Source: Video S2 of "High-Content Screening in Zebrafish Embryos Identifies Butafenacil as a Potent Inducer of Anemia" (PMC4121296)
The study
The authors expose zebrafish embryos, one per well in 384-well glass-bottom plates, to pesticides from 5 to 72 hours post-fertilization (hpf). They then use automated imaging to measure body length, heart rate, arterial circulation, pericardial area and intersegmental vessel area, looking for effects on cardiovascular development and function.

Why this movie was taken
It is the vehicle control (0.1% DMSO, no test chemical), for comparison with a movie of an embryo exposed to the herbicide butafenacil. It shows one live 72-hpf embryo of the fli1:egfp line, anaesthetised with MS-222; the plate was spun to help embryos lie on their side. The line expresses eGFP in vascular endothelial cells, but this single-panel greyscale movie appears to be transmitted light, with no fluorescence evident (the paper does not state the mode for this file). Imaging was on an ImageXpress Micro system at 25–27°C. 32 frames; frame interval, duration and scale are not given, and no clock or scale bar is visible in the frames shown.

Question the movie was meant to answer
Is there visible movement of blood through the embryo, and if so, where and how does it move?

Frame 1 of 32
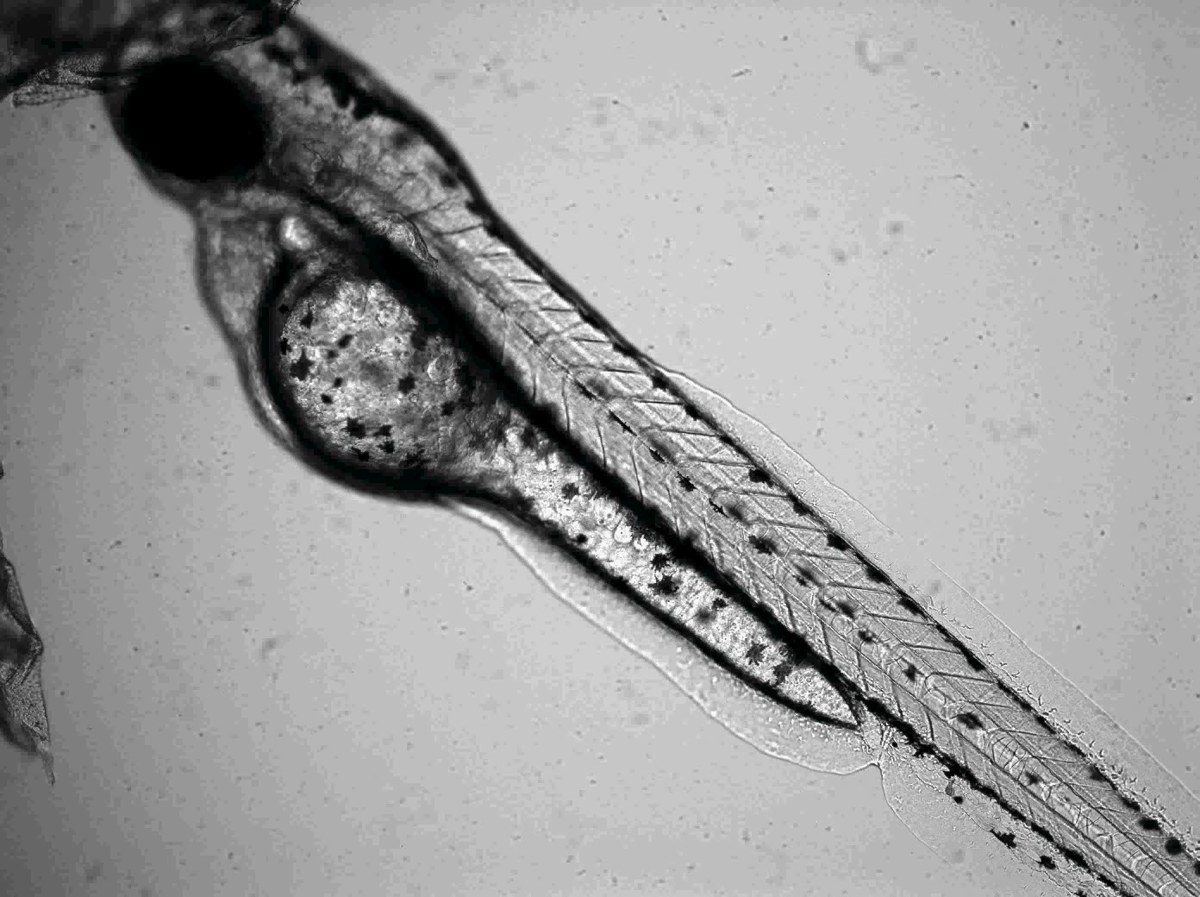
By 72 hpf a zebrafish embryo runs a closed circulation. The two-chambered heart, beneath the head and in front of the yolk, pumps red cells through the gill-arch arteries into the dorsal aorta, which runs under the notochord to the tail. Intersegmental vessels branch between the muscle blocks, and blood returns through the caudal and cardinal veins. The common cardinal veins then carry it across the yolk to the atrium. In transmitted light, haemoglobin-filled red cells supply the moving contrast, so visible flow requires both a working pump and enough circulating cells. This vehicle control sets that baseline; butafenacil belongs to a class known to block protoporphyrinogen oxidase, a haem-synthesis enzyme, so red cells are a plausible target.

The embryo looks well developed: its chevron-shaped muscle blocks are regular, the eye and melanophores are pigmented, and yolk remains in the ball and its extension. The pericardial region is fairly compact, with no obvious swelling that would suggest fluid build-up from heart failure. The grey tissue between eye and yolk probably includes the heart, but its chambers are not distinct, and dense pigment along the trunk probably hides part of the axial vessels. One still frame cannot establish heartbeat or flow; later frames must show either.

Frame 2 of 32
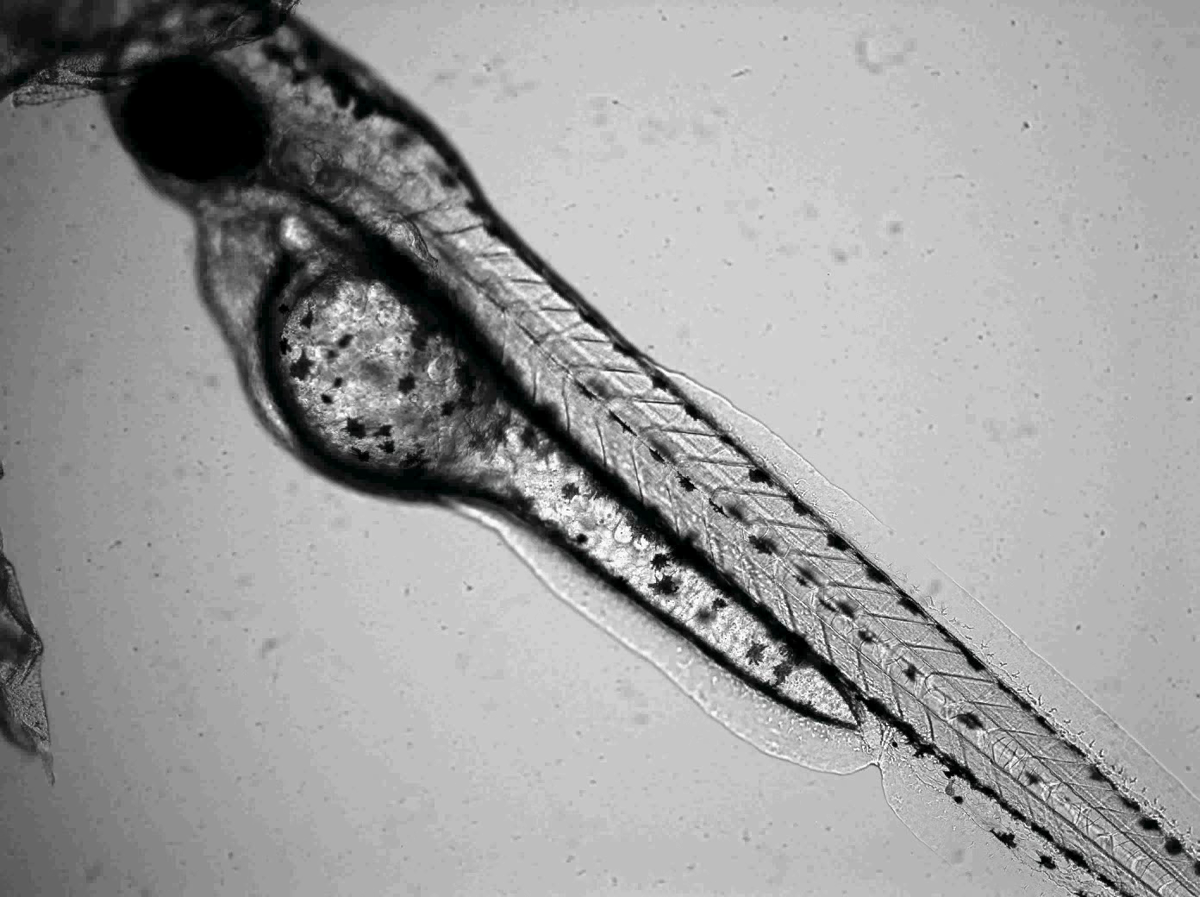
Blood is moving, and the heart is at a different phase of its beat. Cell-sized spots along the dorsal aorta, the tail intersegmental vessels and the dorsal longitudinal vessel above the muscle have all taken new places, while the body outline, muscle blocks and yolk melanophores have not. Movement confined to vessels inside a still body is red cells in circulation, not swimming or drift. In an intersegmental vessel above the yolk ball, one cell has descended about a third of a muscle block toward the axial vessels. That direction makes the vessel a vein draining into the cardinal vein.

In the aorta the cells were drawn out into streaks in the first frame and are now separate spots. Streaking comes from cells moving during the exposure, so aortic flow has slowed, as expected between surges from the ventricle. The shading between eye and yolk has also changed, which fits a moving chamber wall or a changed blood content.

MS-222 blocks voltage-gated sodium channels, silencing nerve and so trunk muscle. The heart's pacemaker cells need no nerve input. In other work on a 48-hpf embryo, low to moderate doses left the heart rate fairly steady while reducing the volume ejected per beat (PMC1955438).

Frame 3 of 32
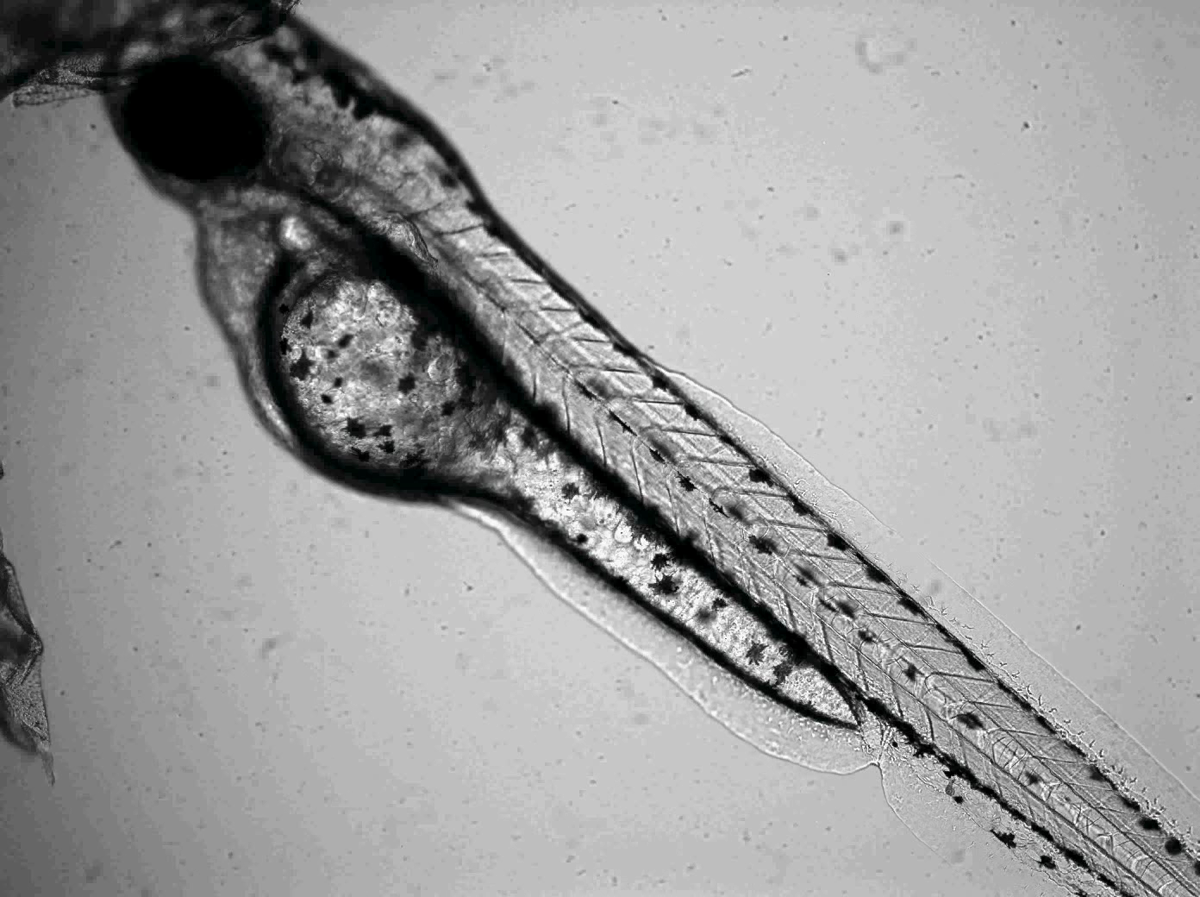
Red cells in the dorsal aorta are moving toward the tail, the direction expected of arterial blood leaving the heart. Their spacing carries over from the last frame, displaced tailward by about two-fifths of a muscle block in both trunk and tail. They can be followed because flow is near its slowest between surges; the aorta never quite stops, since elastic arterial walls probably keep pushing blood on while the ventricle refills.

The heart has moved on to another phase. The centre of the tissue between eye and yolk is paler, and its lower part has darkened into a rim around that centre. Opposite changes in neighbouring parts fit two chambers that contract in turn, because conduction slows at the atrioventricular canal. Blood shifting between chambers or walls moving through the light path could both give this pattern, and the chambers are too indistinct to name.

In the vein above the yolk ball, cells descend again, one by about a quarter of a muscle block. So the pump, an artery and a small draining vein are all carrying flow.

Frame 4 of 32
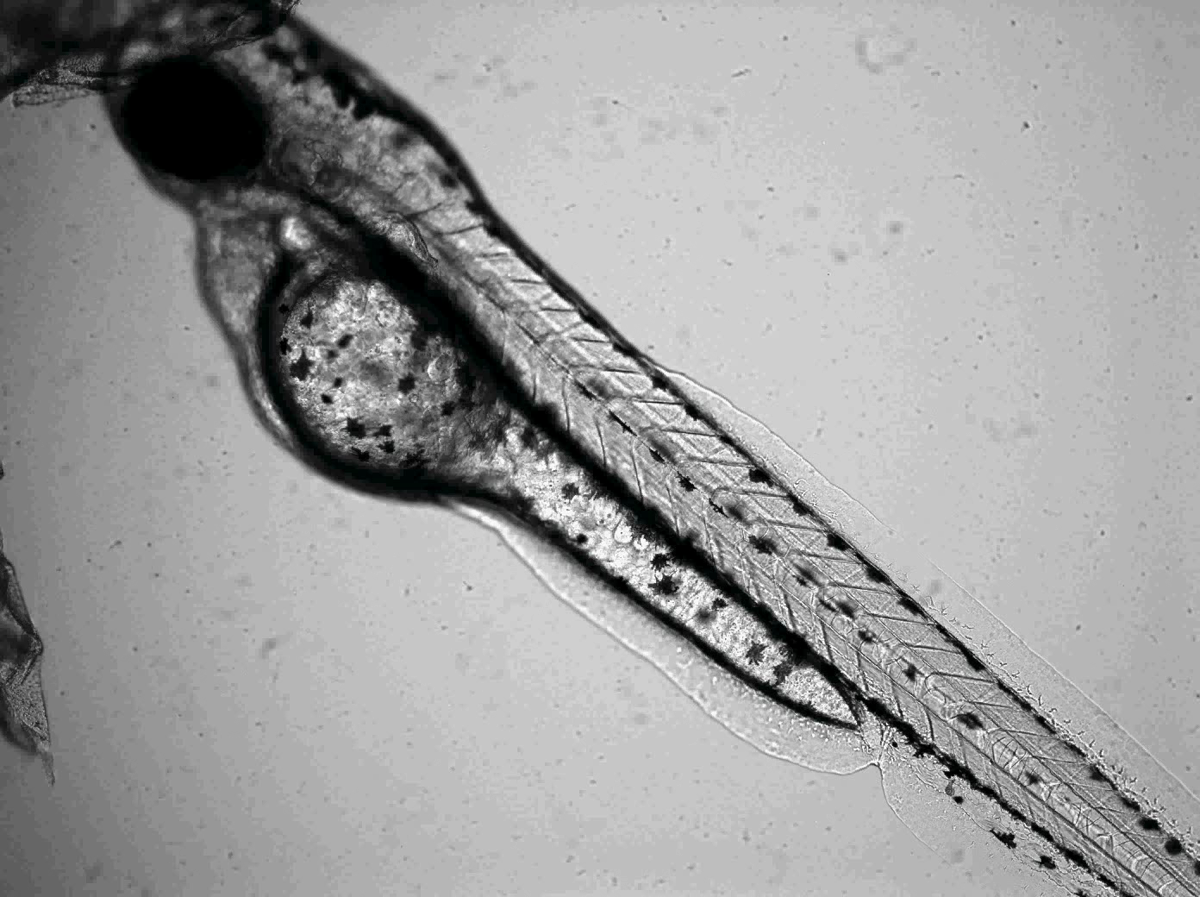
The heart has come back to the phase it showed in the first frame, so three frames span a full cycle of its appearance. The lower part of the tissue between eye and yolk has brightened again and the pale centre has faded, close to the starting pattern. The narrow band along the front of the yolk, just below the heart, has darkened in step. Here the common cardinal vein should bring blood to the atrium, so the darkening may be an inflow of red cells, although movement of the adjoining walls would do the same.

Aortic flow has sped up with this phase: its cells are streaked once more, as at the start, and can no longer be matched one to one. A surge that returns at the same point in the heart's cycle is what ventricular ejection into the aorta would produce.

The small vessels carry cells at very different speeds. In the vein above the yolk ball, cells have descended about two-fifths of a muscle block. In another intersegmental vein, beside the yolk extension, they have moved roughly a tenth of one or less. Narrow vessels fed unevenly from the same pump can differ this much.

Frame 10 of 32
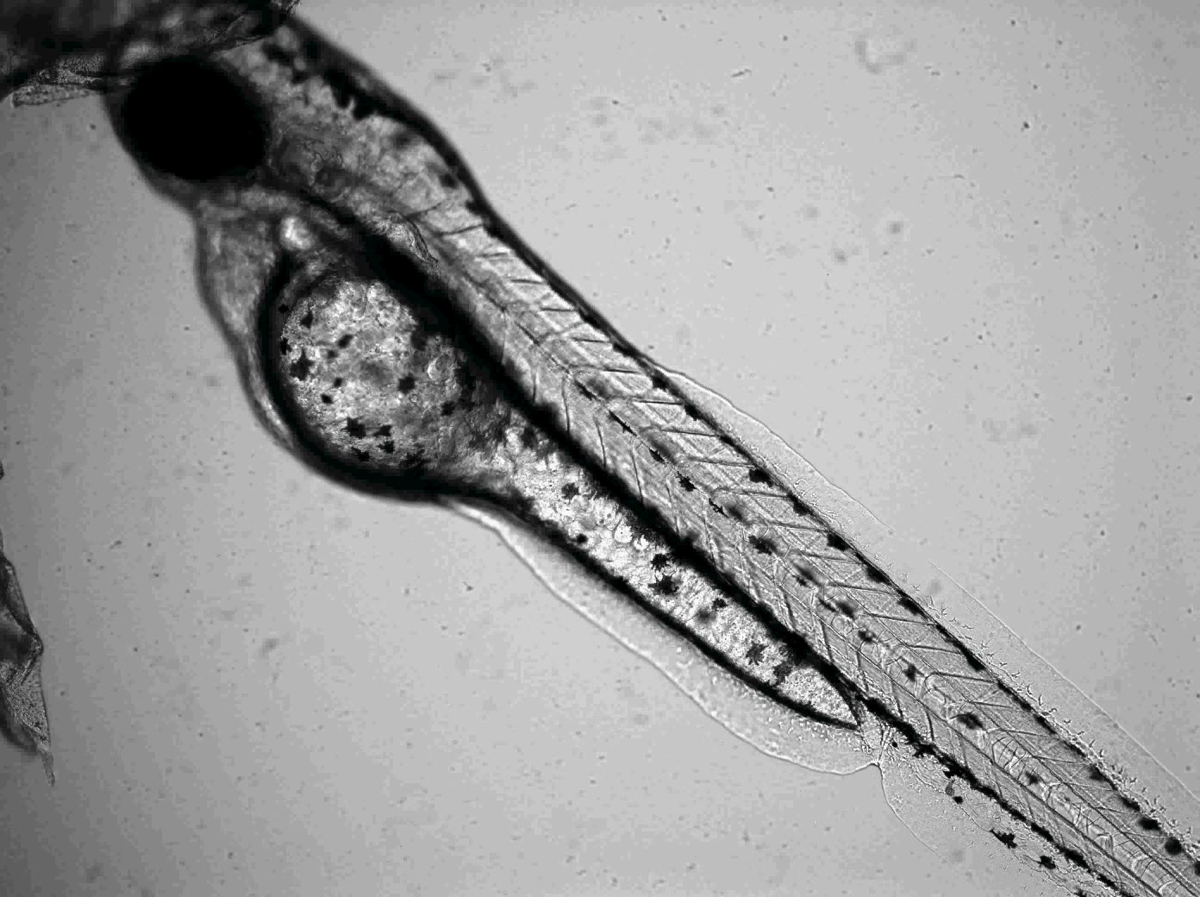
The heart goes through two more cycles and drives two more pulses down the aorta, with no lasting change in the embryo. The tissue between eye and yolk is back at the phase of the last note, and aortic cells are again streaked by fast flow. Within each cycle the aorta passes through a slow moment, when its cells advance about two-fifths of a muscle block tailward between frames. Heart and arterial pulse therefore share one rhythm, so the beats are ejecting blood forward.

The tail shows how that blood reaches the muscle. In one intersegmental vessel red cells climb from the axial vessels toward the dorsal longitudinal vessel, so it is an artery. In a neighbouring vessel nearer the vent they descend, so it is a vein. In other zebrafish embryos, arterial and venous intersegmental vessels also tend to alternate along one side, though imperfectly (PMC6737902). The dorsal longitudinal vessel joins them, letting blood cross from one segment to the next.

The pericardial outline, yolk and muscle blocks hold still, so the anaesthetised trunk stays quiet and no swelling is apparent.

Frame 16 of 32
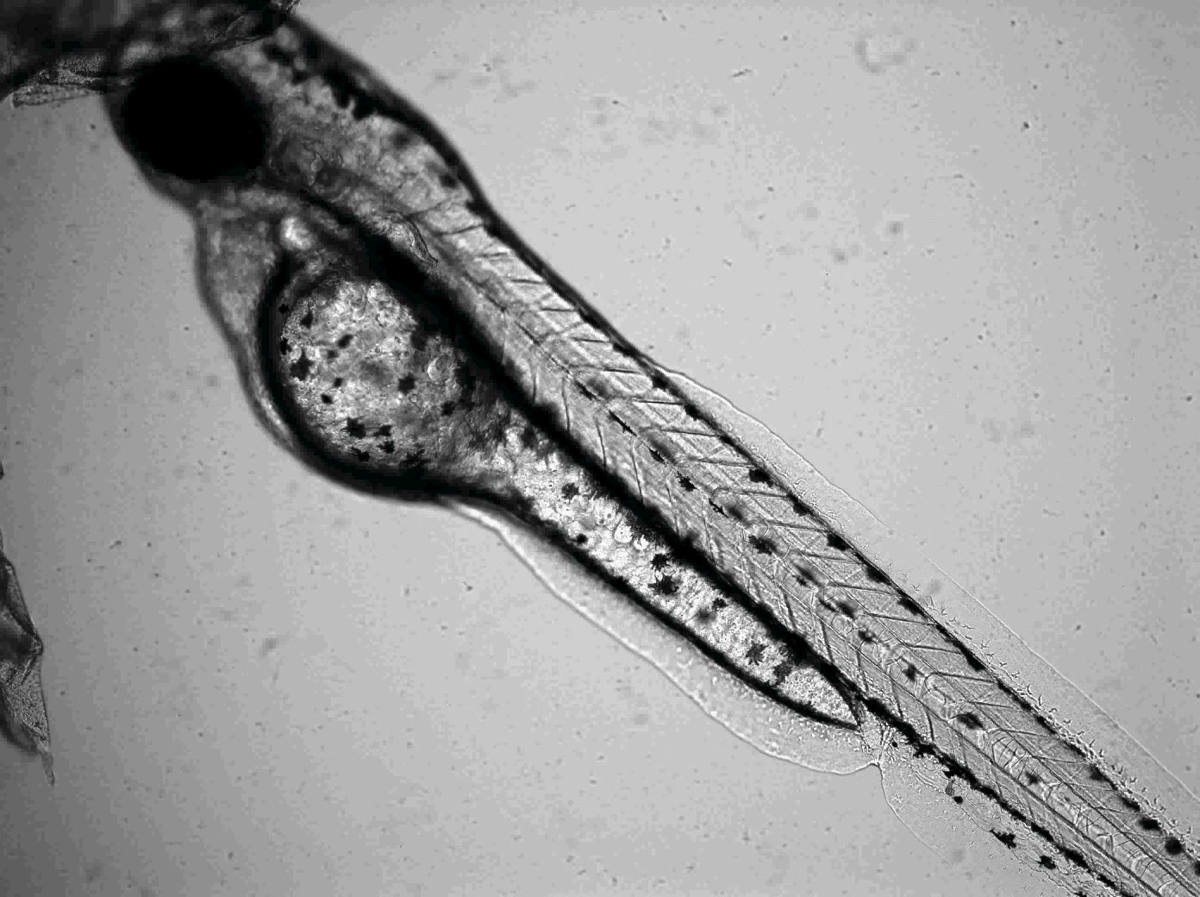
The heartbeat and aortic pulse continue unchanged, but flow in one small vein has slackened. Two more cycles return the tissue between eye and yolk to nearly the same pattern, and the aorta again alternates between streaked, fast cells and separate, slow ones. In the intersegmental vein beside the yolk extension, cells had been descending at roughly a fifteenth of a muscle block per frame. In the last few frames they have slowed to about a third of that, and two cells one behind the other slow together.

Because the pump's rhythm is unchanged, the cause is probably local. A cell lodged near the outlet, a rise in pressure in the cardinal vein, or a shift of blood into parallel intersegmental vessels could each do it, and none can be seen. Elsewhere the supply persists: in a tail intersegmental vein, a cell descends most of the vessel's length within a few frames. Red cells also enter intersegmental vessels sporadically in other zebrafish embryos, unlike their regular pulsing in the aorta (PMC9251365).

The pericardial outline, yolk and muscle blocks hold their positions.

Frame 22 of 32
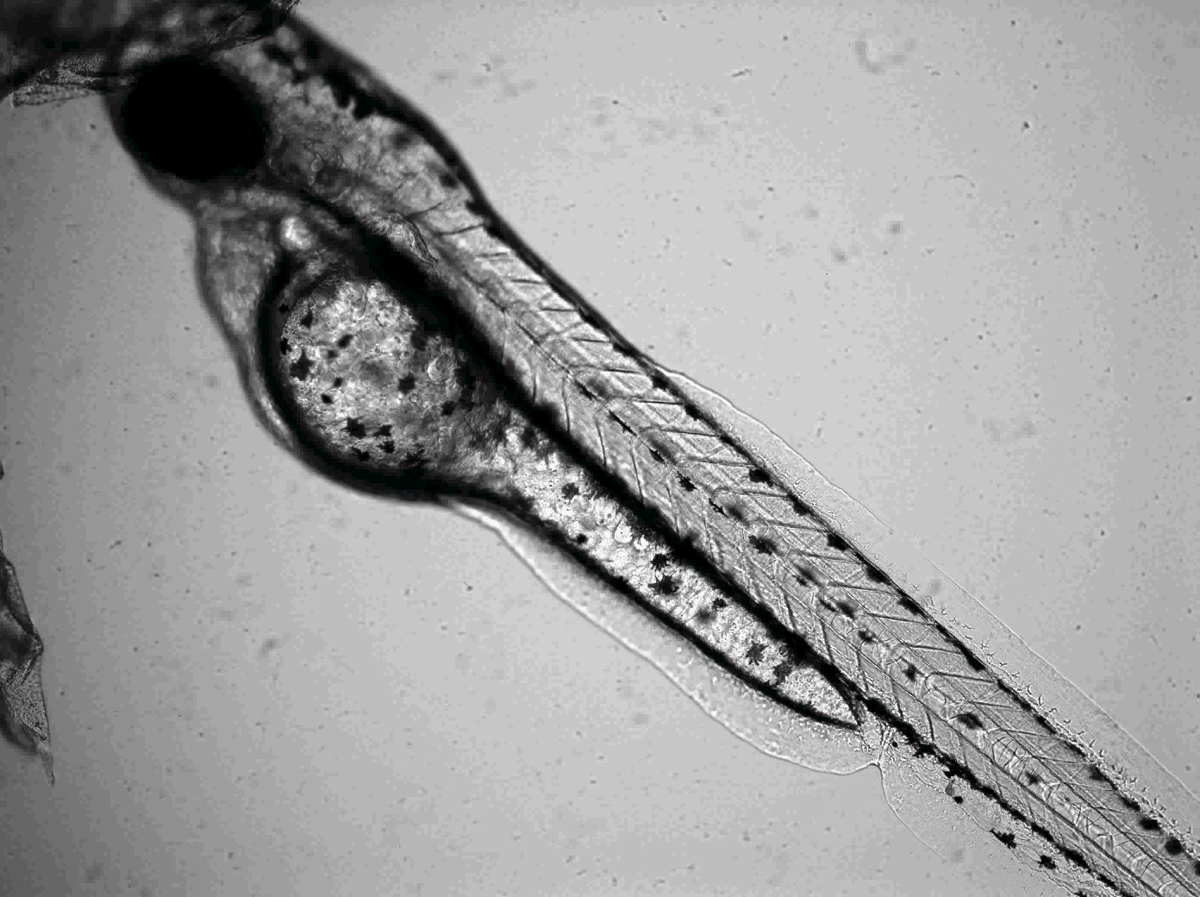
The small vein beside the yolk extension has recovered its flow. Its cells crept for the first half of this interval and then resumed their descent toward the cardinal vein at about their former pace, so the slowdown was a passing hold-up and not a blocked vessel. The heart and aortic pulse kept the same rhythm throughout, which supports a local cause.

Blood also moves along the dorsal longitudinal vessel. In the tail, a cell in one stretch travels headward past a muscle segment's junction, stepping less when the aorta is slow and more when it surges. Direction here is set by which neighbouring intersegmental vessels feed and which drain, so it need not follow the tailward flow in the aorta. The cardiac pulse evidently reaches this far into the small vessels.

The tissue between eye and yolk is again at the phase of the last note. Pacemaker cells have probably kept firing under MS-222, whose deeper doses can slow or stop larval hearts. Without a frame interval, no rate in beats per minute follows. The pericardial outline, yolk and muscle blocks are unchanged.

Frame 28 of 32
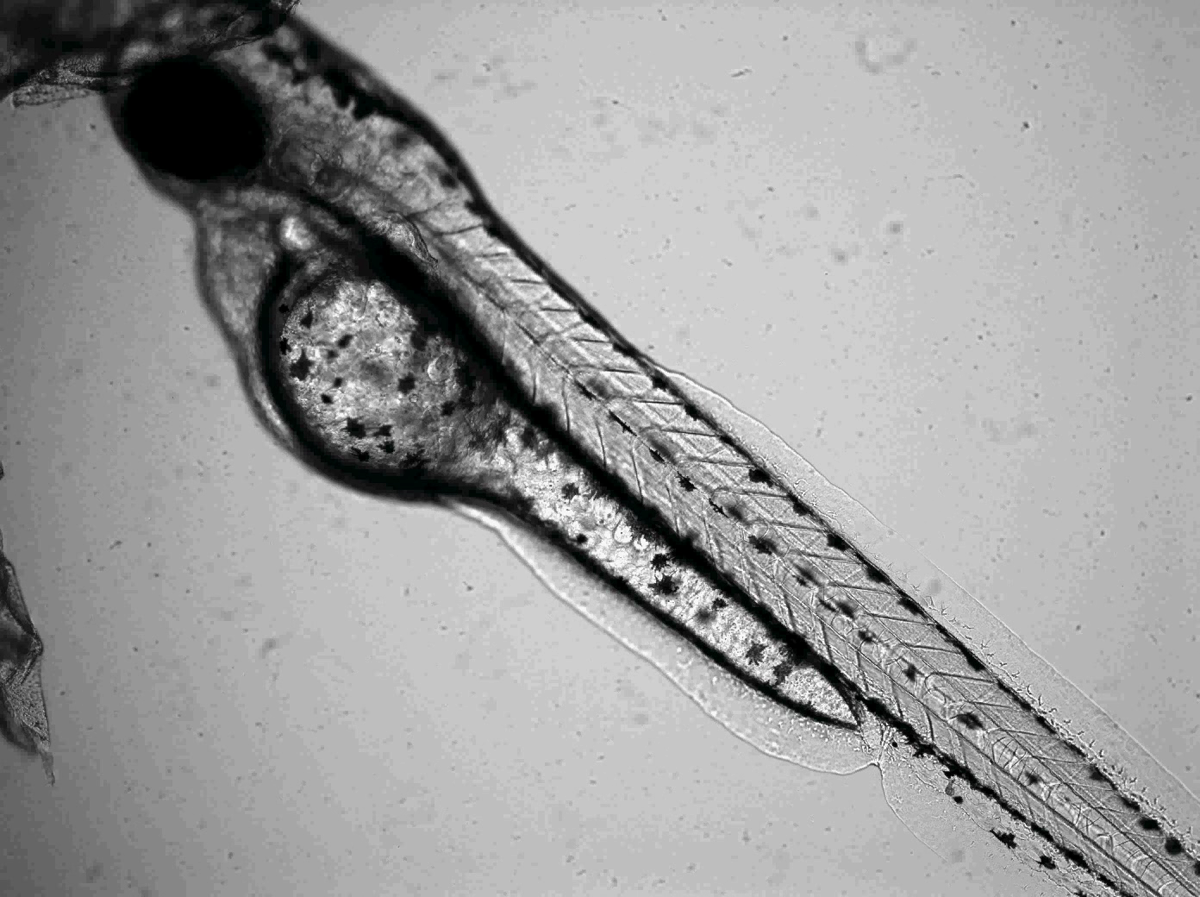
Circulation is steady, with two more heart cycles and two more aortic pulses. The tissue between eye and yolk is close to its phase at the last note. Between surges the aortic cells again advance about two-fifths of a muscle block tailward per frame, the same slow-phase step as before, so forward flow has not visibly weakened.

The small vessels keep their directions. Cells climb the intersegmental artery near the end of the visible tail and descend the veins above the yolk ball and beside the yolk extension, the latter still at its recovered pace. Keeping the same direction through surge and lull suggests that pressure in these vessels stays higher on the arterial side throughout the beat. The dorsal aorta, intersegmental arteries, dorsal longitudinal vessel and intersegmental veins thus act as one perfused circuit.

A beating heart alone would not prove this, because forward output also needs working valves, an open vessel loop and enough filling. Cells advancing along the vessels show that these conditions are met well enough here. The pericardial outline is still compact, with no sign of fluid building up.

